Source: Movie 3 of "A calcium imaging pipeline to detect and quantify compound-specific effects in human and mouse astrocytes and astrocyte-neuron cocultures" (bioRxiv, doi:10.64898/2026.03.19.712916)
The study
The authors record calcium signals in cultured mouse and human astrocytes, detect individual events with AQuA software, and measure their fluorescence, amplitude, frequency, duration and area under different compounds.

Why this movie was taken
It tests ATP, a purinergic receptor agonist (50 µM, added to the well), on mouse astrocytes grown with neurons. The cultures come from embryonic day 18 hippocampus. Astrocytes express membrane-targeted GCaMP6f under the GFAP promoter (AAV), a calcium sensor that is brighter when calcium rises. Neurons are present but not described as labelled here. Widefield, 40x air objective, 37°C. There is one panel in a false-colour intensity scale (dark purple low, yellow-white high); the printed label reads "Baseline" at the start and "ATP" at the end. Whether display scaling is the same in both parts is not stated. Astrocytes were recorded at 300 ms per frame; no clock is printed, any gap between the two parts is not given, and many file frames are duplicates. Scale bar 100 µm.

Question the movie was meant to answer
Does astrocyte calcium activity differ between baseline and ATP, and if so, where and with what time course?

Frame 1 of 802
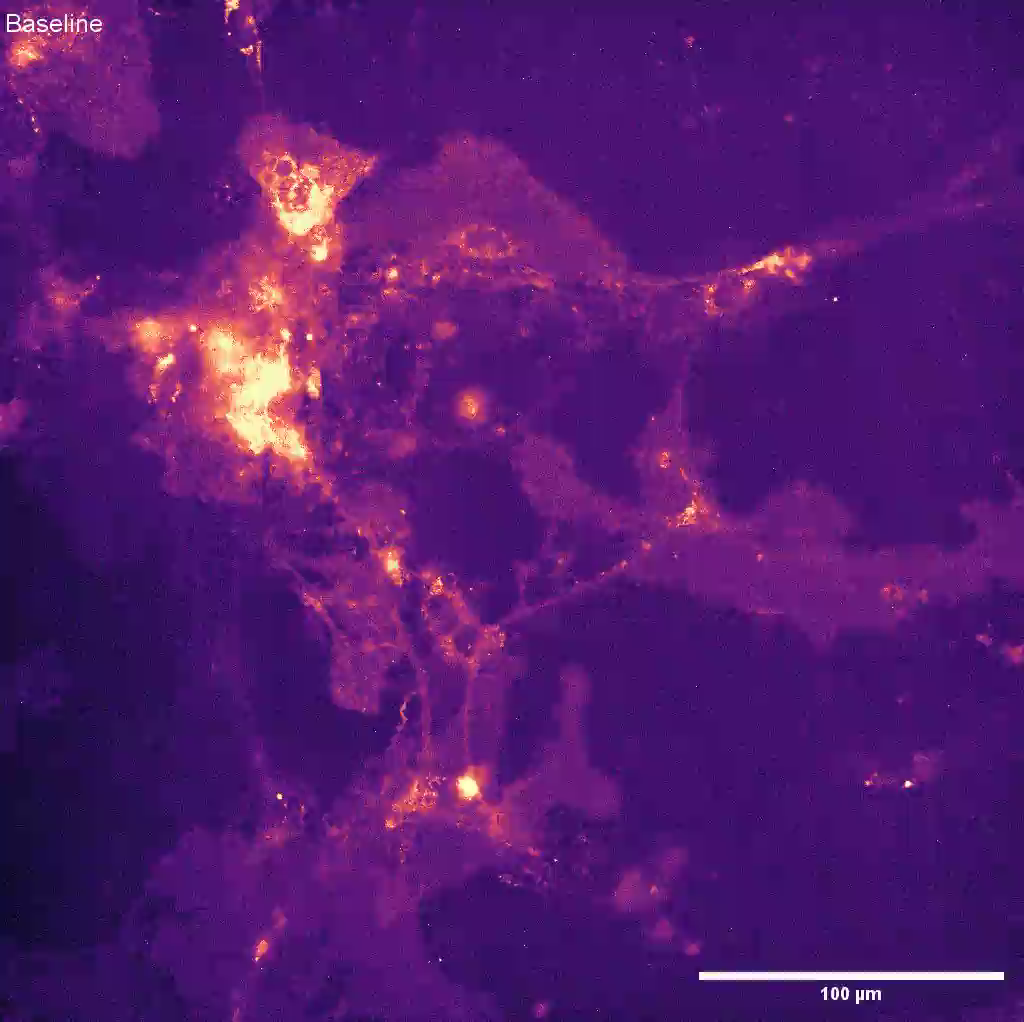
Astrocytes from embryonic hippocampus, grown among unlabelled neurons, form a patchy network of flat, spread sheets joined by thin processes, and membrane-targeted GCaMP6f reports calcium just beneath their plasma membrane. Astrocytes signal chiefly through calcium rather than spikes. In other work, ATP opens P2X channels and activates Gq-coupled P2Y receptors, whose IP3 releases calcium from the endoplasmic reticulum; pumps then clear it, while gap junctions and released ATP can recruit neighbours. Adding 50 µM ATP probes how strongly, how widely and for how long these cells answer.

At baseline, most astrocyte lamellae sit at a dim, even level, consistent with low resting calcium, and the gaps between them probably hold neurons and unlabelled cells. One cluster is far brighter, with a near-saturated centre, and an adjoining compact cell holds ring-like, vacuole-like structures. Bright puncta also gather around cell centres and along processes. A single frame cannot separate raised calcium from heavy sensor expression, internal membranes loaded with sensor, overlapping or rounded cells, or autofluorescent debris; the vacuolated cell may be stressed. Only change over time will show which sites are active, and the saturated cluster may hide further rises.

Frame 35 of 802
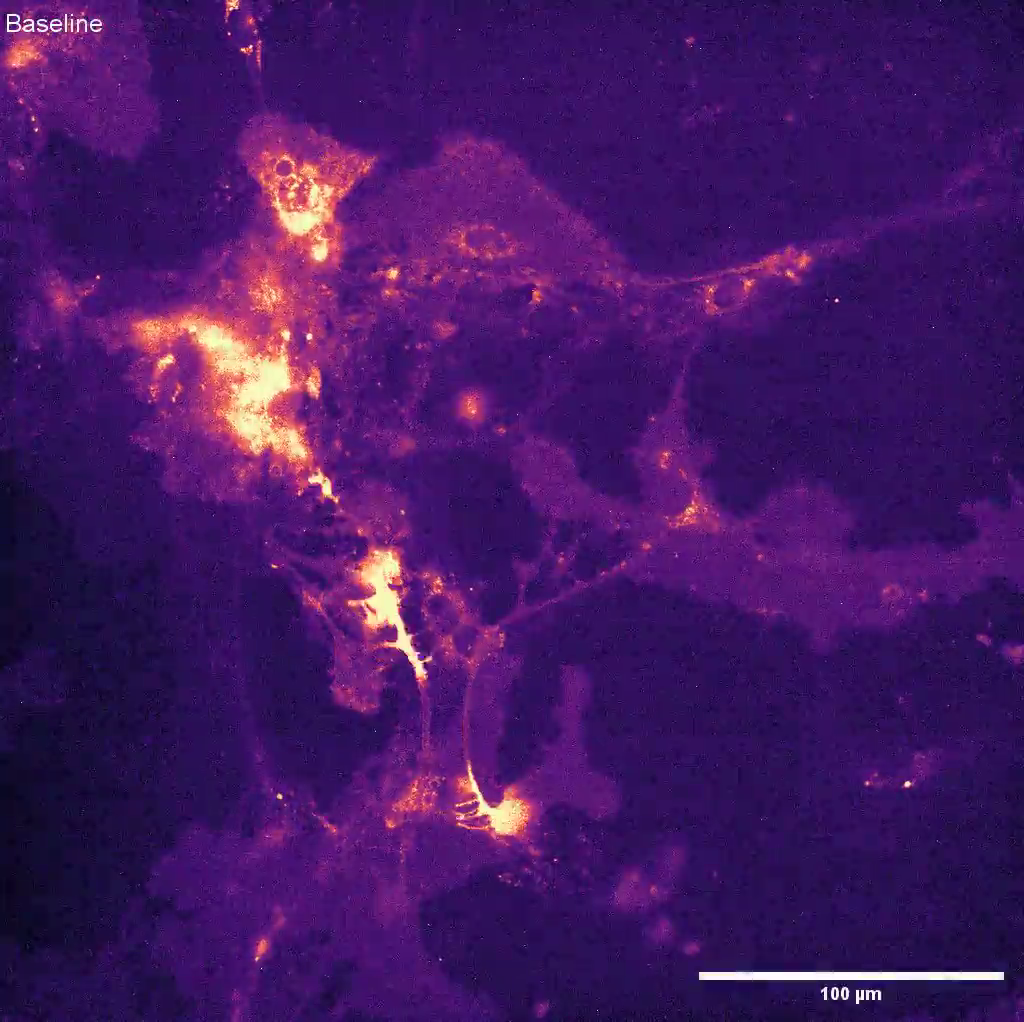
The astrocytes are spontaneously active before any ATP is added, firing local calcium events at different sites and times rather than together. In the central group, GCaMP6f first brightens in a thin process. After partly fading there, the signal flares again and fills the adjoining lamella, then falls back to near rest while a neighbouring process and its branchlets light up. A patch in the large lower sheet starts small, broadens and shifts across it, then vanishes. Such spread fits calcium-induced release through IP3 receptors, with pumps ending each event; calcium entry across the membrane or transmitter from the unlabelled neurons could be the trigger. The successive neighbours may be coupled or merely coincident.

The compact bright spot noted earlier dimmed, and the region beside it now flares into a branched process, so it was at least partly a calcium event, not just debris. The saturated cluster has also enlarged along its edge, while most other sheets stay quiet. Any ATP effect must exceed this baseline.

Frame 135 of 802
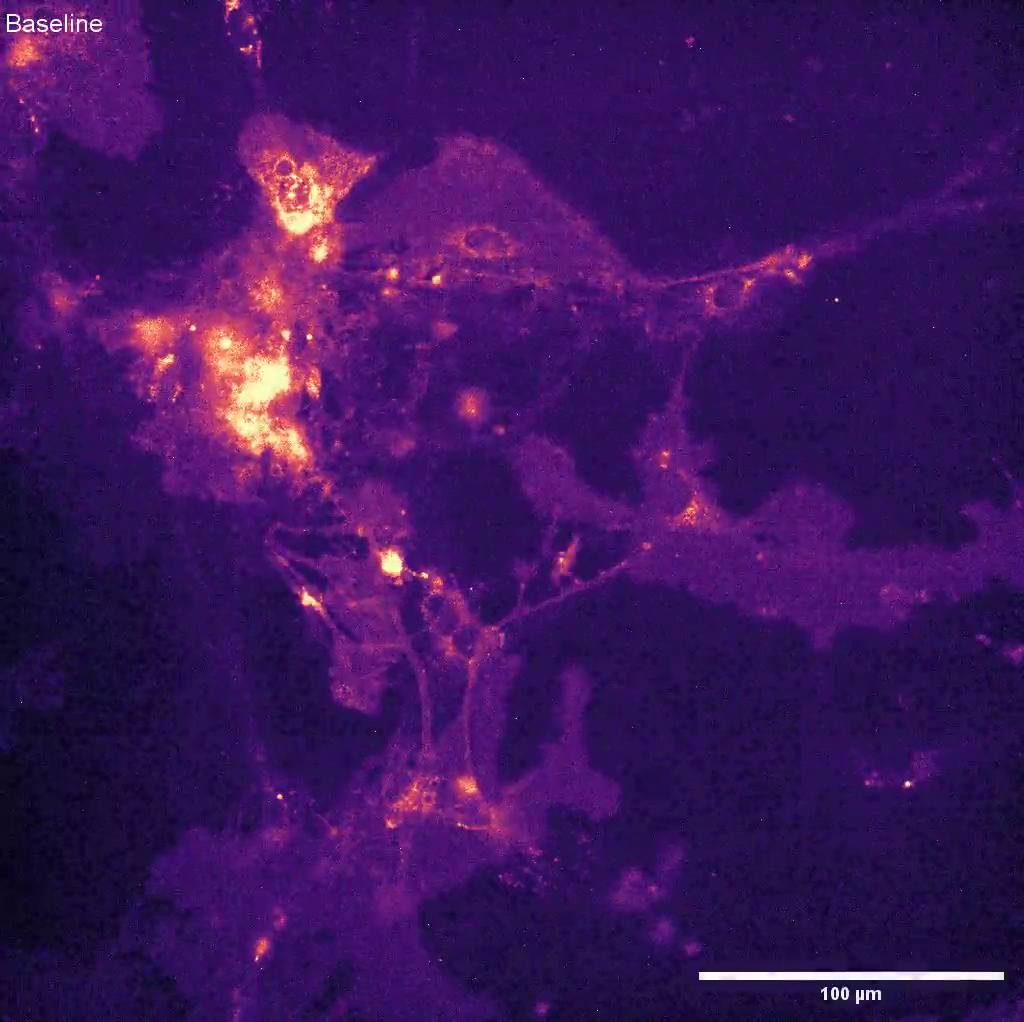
The astrocytes keep up their baseline pattern of local calcium events with no synchronous wave, yet some events travel far. The flare at the foot of the process joining the lower sheet to the right-hand cell climbs that process and then enters a branchlet, covering about 70 µm in some 14 file frames while the lobe at its foot fades. Such spread without fading fits regenerative release, probably through IP3 receptors, rather than passive diffusion. The flare in the central branched process instead collapses near where it arose.

Activity then appears in a perinuclear part of the lower sheet, in an arm of the right-hand cell, and as a patch in that cell's sheet that moves in toward the cell centre. A focus in the lower sheet broadens to about 70 µm, splits and vanishes, and the upper-left cell flares twice. This turnover fits compartments that fire independently, each ended by pumps and probably IP3-receptor inactivation.

The compact central spot flares again, marking it as a recurrent site. The bright cluster loses its upper extension but keeps its core. The vacuolated cell's lower side and upper process each brighten briefly, so this cell signals too despite its constant bright core.

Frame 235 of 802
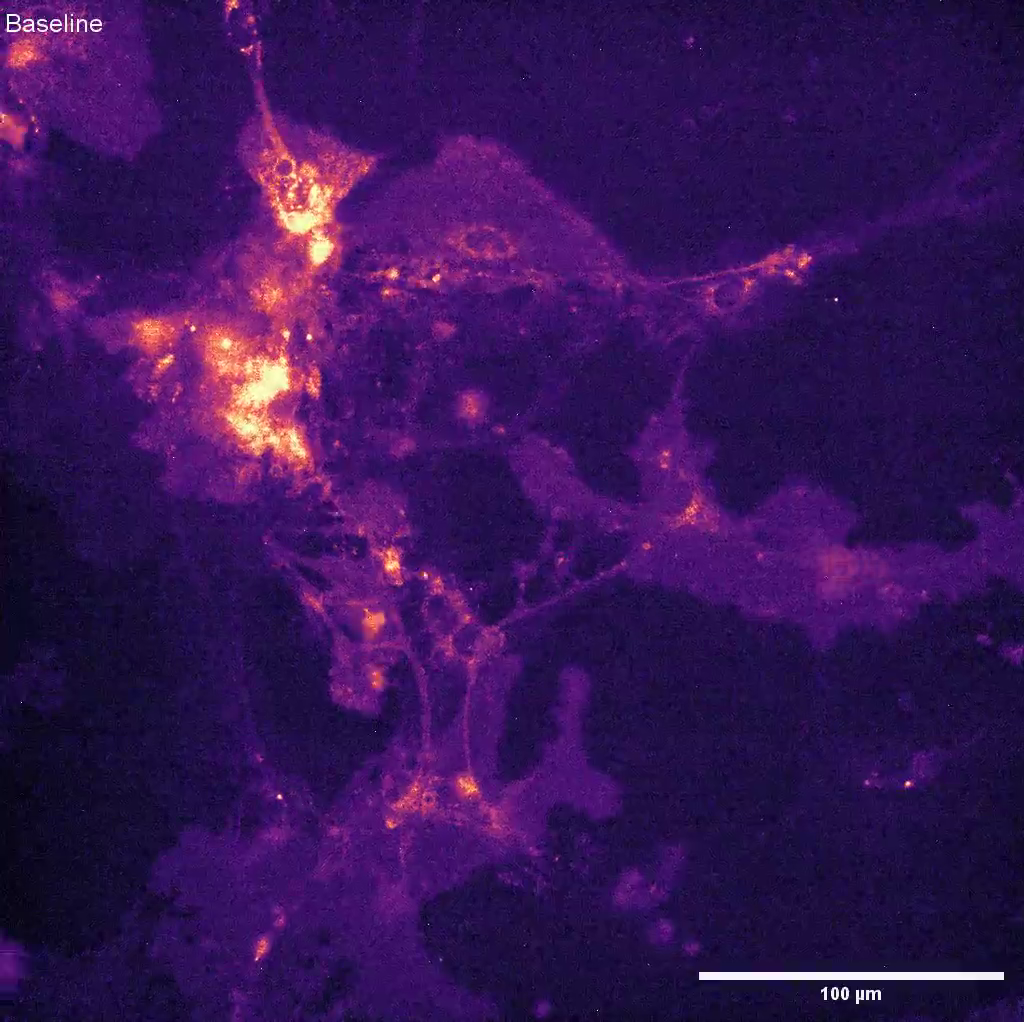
The astrocytes still signal in local, short-lived compartments before ATP, and one strong event travels down a process and stops. The upper part of the central lamella lights up intensely, calcium fills the rest of it, and the signal then runs down the process joining this group to the lower sheet, covering about 50 µm in some ten file frames while the lamella behind it recovers. The lower sheet does not ignite, perhaps because calcium and IP3 are diluted or cleared where the process meets a larger compartment.

Midway, the lower sheet repeats its broad, sideways-spreading event over the same area as before, its perinuclear region flares, and two arms of the right-hand cell are raised together. The bridge between them stays dim, so shared neuronal input or chance fits better than a passing wave, though a brief one could be missed. The thin process that held a bright spot earlier then flares along its length, making it another recurrent site.

By now, two patches in the central lamella and a broad, dim one in the right-hand sheet are active. The vacuolated cell's upper process and a spot at its lower side brighten again, so it too fires repeatedly.

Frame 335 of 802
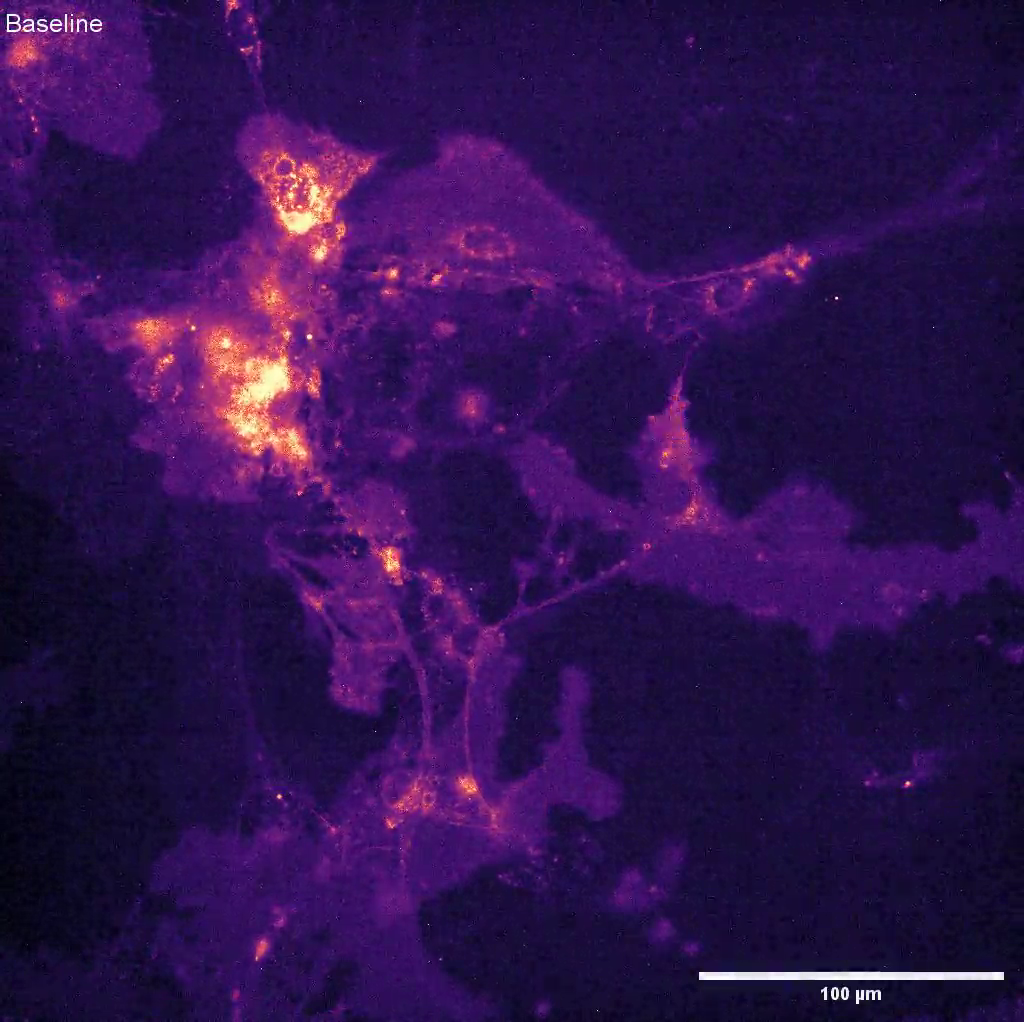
The astrocytes still release or admit calcium in separate compartments, but neighbouring compartments can now be seen handing a wave on. In the central group, an outer process flares, the tab of the lamella beside it fills, calcium passes along a connecting branch, and the main lamella then lights up before the whole group falls back near rest. This order fits local release regenerating as it crosses from one compartment to the next.

Later, a branchlet on the process joining the right-hand cell to the lower sheet fires. Calcium runs down that process, about 70 µm in some ten file frames, and ignites the side lobe at its foot, the reverse of the route seen at the start of the baseline. This process therefore conducts both ways, whereas the process from the central group earlier failed to ignite the sheet. Most of the lower sheet stays quiet here too, so spread remains limited.

The right-hand cell's upper arm flares first at its thin tip, recovers, and is now more broadly raised, marking a recurrent site. The upper-left and vacuolated cells also flare and recover. A rounded patch beside the bright cluster appears briefly from a dark area, so some apparent gaps probably contain astrocyte membrane with little sensor.

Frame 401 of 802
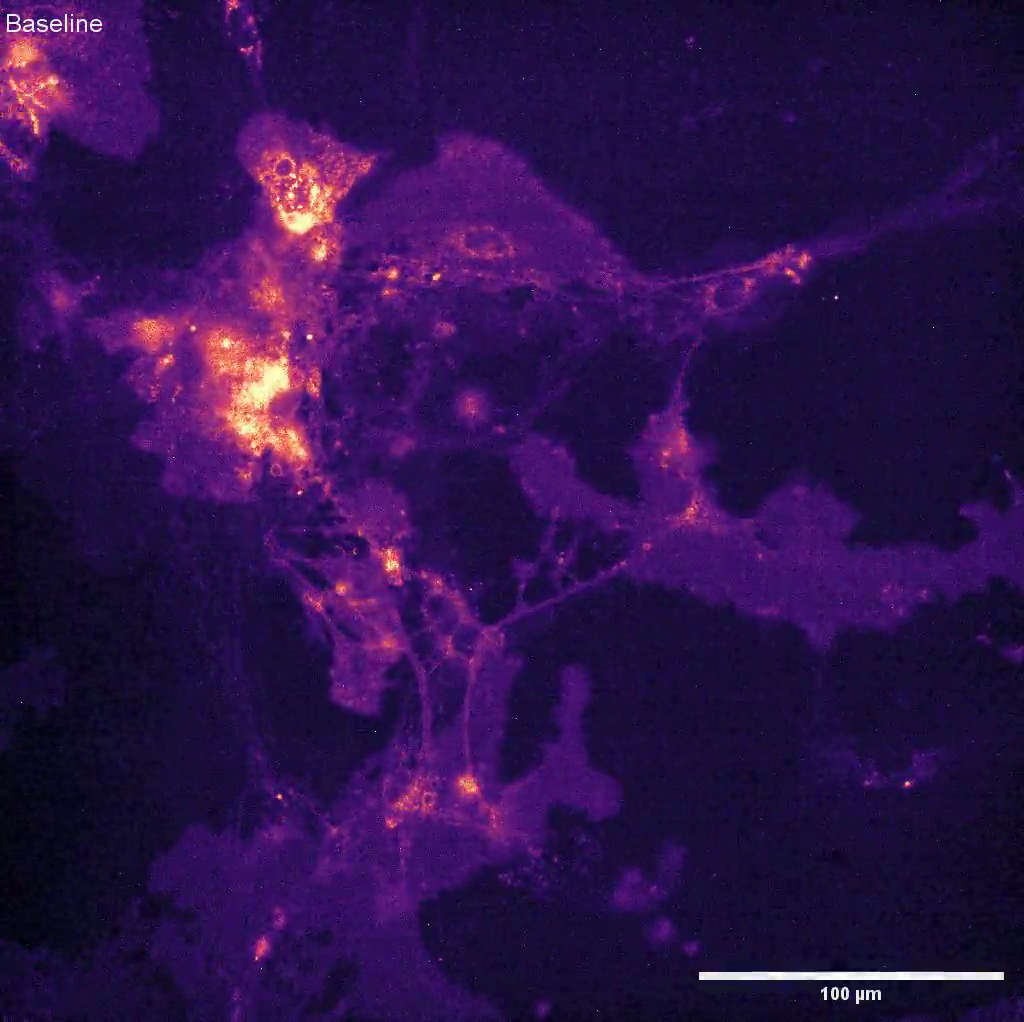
The astrocytes remain in their baseline mode of scattered local calcium events, and cell geometry seems to shape them. In flat sheets calcium starts as a rounded patch and then spreads. The lower sheet repeats its familiar event: a focus about 20 µm wide broadens to some 70 µm, splits and fades. These events have returned to the same area roughly every 80 file frames, so this region has its own slow rhythm, perhaps set by store refilling or recovery of IP3 receptors. In the right-hand sheet a patch moves about 45 µm inward to the cell centre, dimming behind its front. One in the upper sheet near the vacuolated cell stays local.

Thin processes instead confine calcium to short, intense segments. In the central group's outer process, the active segment shifts toward the far tip and then back partway while most of the adjoining lamella stays dim, so either a small wave travels along it or separate sites fire in turn.

The right-hand cell's upper arm recovers and rises again, confirming it as a recurrent site. The upper-left cell also fires again late, around its centre and processes. No network-wide rise precedes ATP.

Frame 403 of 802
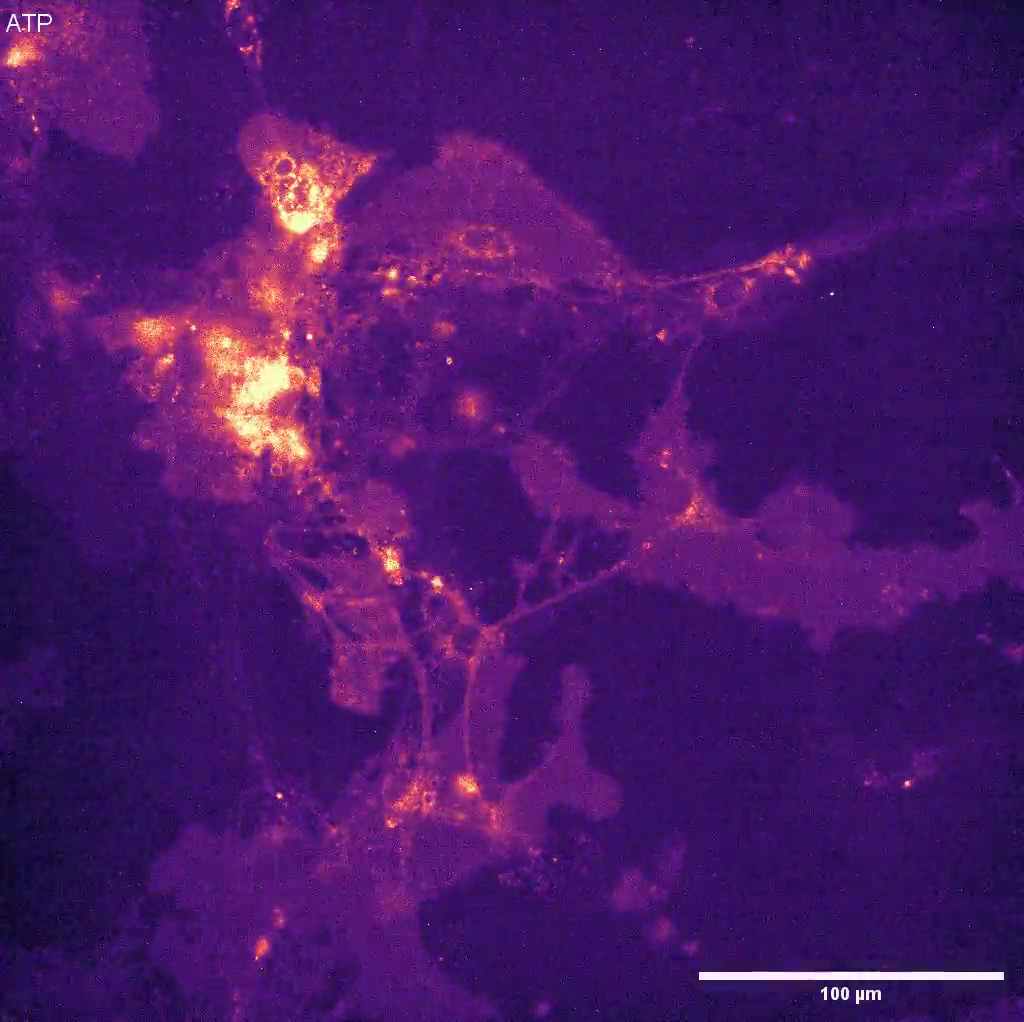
The astrocytes have entered the recording labelled ATP, but they show no network-wide calcium rise yet. The whole field is brighter, including the cell-free gaps. The first baseline views carried a similar glow that faded over the following frames without any drug, so this shift more likely comes from restarting the recording than from GCaMP6f reporting calcium. The bright cluster and vacuolated cell look stronger too, but they cannot be read as ATP responders on that basis.

Against this lift, several sites have actually fallen: the upper-left cell has lost most of its activity around its centre and processes, the right-hand cell's upper arm has dimmed, and spots in the central lamella have faded. These are probably baseline events that ended during the unrecorded gap. Cell outlines are unchanged, so ATP has caused no visible retraction or swelling.

Either ATP has not yet been added or reached its receptors, IP3 and calcium are still building, or a fast first peak passed before recording resumed.

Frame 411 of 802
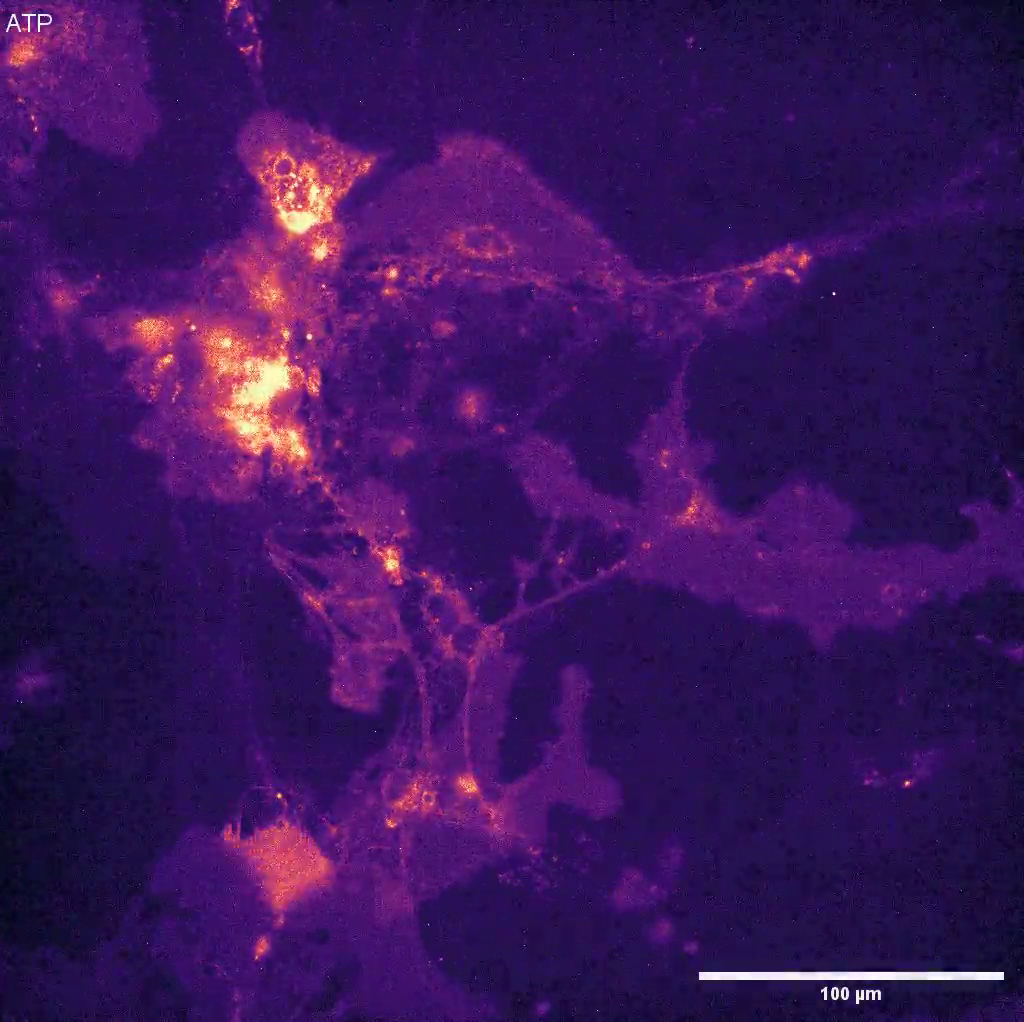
One astrocyte region in the lower sheet launches a regenerative calcium wave, the first clear rise in the ATP recording. A few puncta brighten near the sheet's upper edge, then an intense focus about 12 µm wide appears beside them and grows to roughly 35 µm, reaching the fine protrusions on the margin. As it spreads, the signal becomes more even and its centre less intense. This fits IP3 receptors releasing calcium that triggers neighbouring receptors, while pumps and diffusion lower it behind the front.

This same area fired repeatedly at baseline, growing from a similar focus to about 70 µm, and the present patch is still smaller. It is therefore best read as the region's own recurrent event; ATP acting on P2Y receptors could have hastened it, but nothing here requires that. The central group, right-hand sheet and bright cluster do not join in; only a faint patch at the far left margin also rises. ATP may not yet have reached the cells.

The cell-free background is falling, as it did early in the baseline, supporting my view that the initial field-wide brightening was not calcium.

